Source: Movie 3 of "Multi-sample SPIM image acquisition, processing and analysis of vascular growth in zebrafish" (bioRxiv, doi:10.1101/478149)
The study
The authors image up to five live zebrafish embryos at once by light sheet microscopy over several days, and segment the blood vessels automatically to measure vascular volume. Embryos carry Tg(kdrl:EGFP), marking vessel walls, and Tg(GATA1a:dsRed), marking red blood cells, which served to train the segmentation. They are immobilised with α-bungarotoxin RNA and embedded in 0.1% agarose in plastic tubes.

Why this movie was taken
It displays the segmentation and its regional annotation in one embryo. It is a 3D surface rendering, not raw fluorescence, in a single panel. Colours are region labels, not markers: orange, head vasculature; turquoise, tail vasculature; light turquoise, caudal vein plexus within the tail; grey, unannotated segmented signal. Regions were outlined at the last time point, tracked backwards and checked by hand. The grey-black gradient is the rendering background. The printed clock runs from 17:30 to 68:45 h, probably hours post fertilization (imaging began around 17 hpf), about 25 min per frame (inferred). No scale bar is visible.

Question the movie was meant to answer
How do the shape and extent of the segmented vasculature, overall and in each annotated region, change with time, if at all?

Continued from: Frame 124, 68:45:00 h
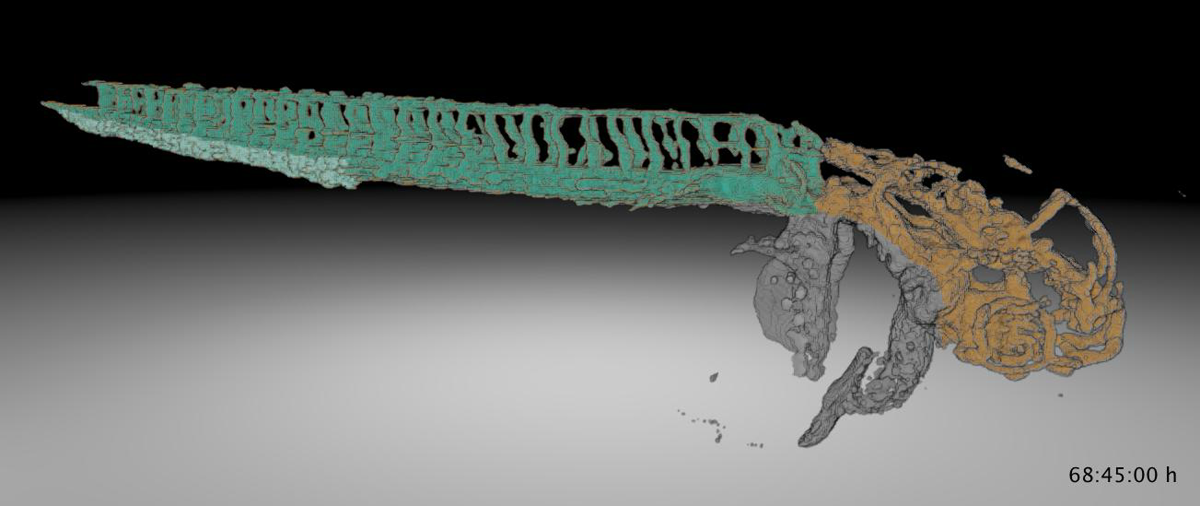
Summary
Endothelial cells build this network by assembling axial vessels, sprouting from them, fusing the sprouts and then remodelling. At 17:30, trunk-tail angioblasts form a thin, beaded cord and the head holds a bulky domain. The cord becomes continuous and, from about 22 h, separates into strands, probably aorta and cardinal vein. Intersegmental sprouts rise by 24:10 in a head-to-tail wave, as known from VEGF-guided, Notch-restrained sprouting. By 34:35 their tips have joined into a dorsal longitudinal vessel along much of the trunk, nearly reaching the tail tip by 46:40.

Meanwhile the caudal plexus changes from a compact cluster into a long band. In the head, a presumed ocular ring forms by 28:45 and fills, and a dorsal loop meets the other head vessels around 53 h. Over the front of the yolk, a presumed common cardinal vein starts by 27:30 and spreads ventrally until about 61 h. Tail lengthening slows, apart from a probable posture shift at 63:45 in which the head straightens on the trunk, and nearly stops by 68:45. Flow and lumens remain unseen.

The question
The movie answers this clearly for shape and extent, but only partly for volume. Overall, discontinuous cords at 17:30 become a connected, branched network, with the fastest reorganisation before about 40 h. The tail forms a ladder by 34:35 and lengthens until it nearly plateaus by 68:45. Between those times the caudal plexus grows about 2.2-fold in projected length, against about 1.4-fold for the whole trunk-tail region, and accounts for nearly four fifths of the gain, with little deepening. The head gains loops and finer branches, seen by comparing 34:35, 46:40 and 63:20. Volume changes are uncertain: posterior openings close and reopen too quickly for vessel growth, labels shift, a smooth patch over the yolk may not be vessel, and the rendering gives no volume measurements.

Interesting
First, the caudal plexus elongates disproportionately without deepening. Its endothelium may proliferate and rearrange along the growing tail axis rather than spread ventrally. Other embryos in this study bend their tails sideways, mostly before about 53 h, so unbending may add to the early gain; yet from 53:20 to 68:45 the plexus still lengthens by about 19%, against about 3% for the vessels in front of it. I am fairly sure of the shape change, less of the cause. Tracking nuclei with a kdrl nuclear reporter, with and without cell-cycle inhibition, would separate division from stretching.

Second, the front trunk joins the dorsal vessel late, between about 38 and 40 h, although sprouting generally advances from head to tail. Local cues may delay fusion there, or weak signal may hide early links. My confidence is moderate. High-resolution imaging of tip cells with a VE-cadherin reporter would test this.

Third, a beaded strand ahead of the presumed common cardinal vein joins its tip by about 61:15, yet no surface links it to the heart. In zebrafish this vein starts as an open-ended tube and its endothelial sheet reaches the heart by about 50 hpf [PMC13404086], so the link may be late here or too dim to segment. I am fairly confident of the vein's identity, less of the delay. Photoconverting the leading cells and following them in raw fluorescence, with the red blood cell channel showing where blood spills, would distinguish the two.

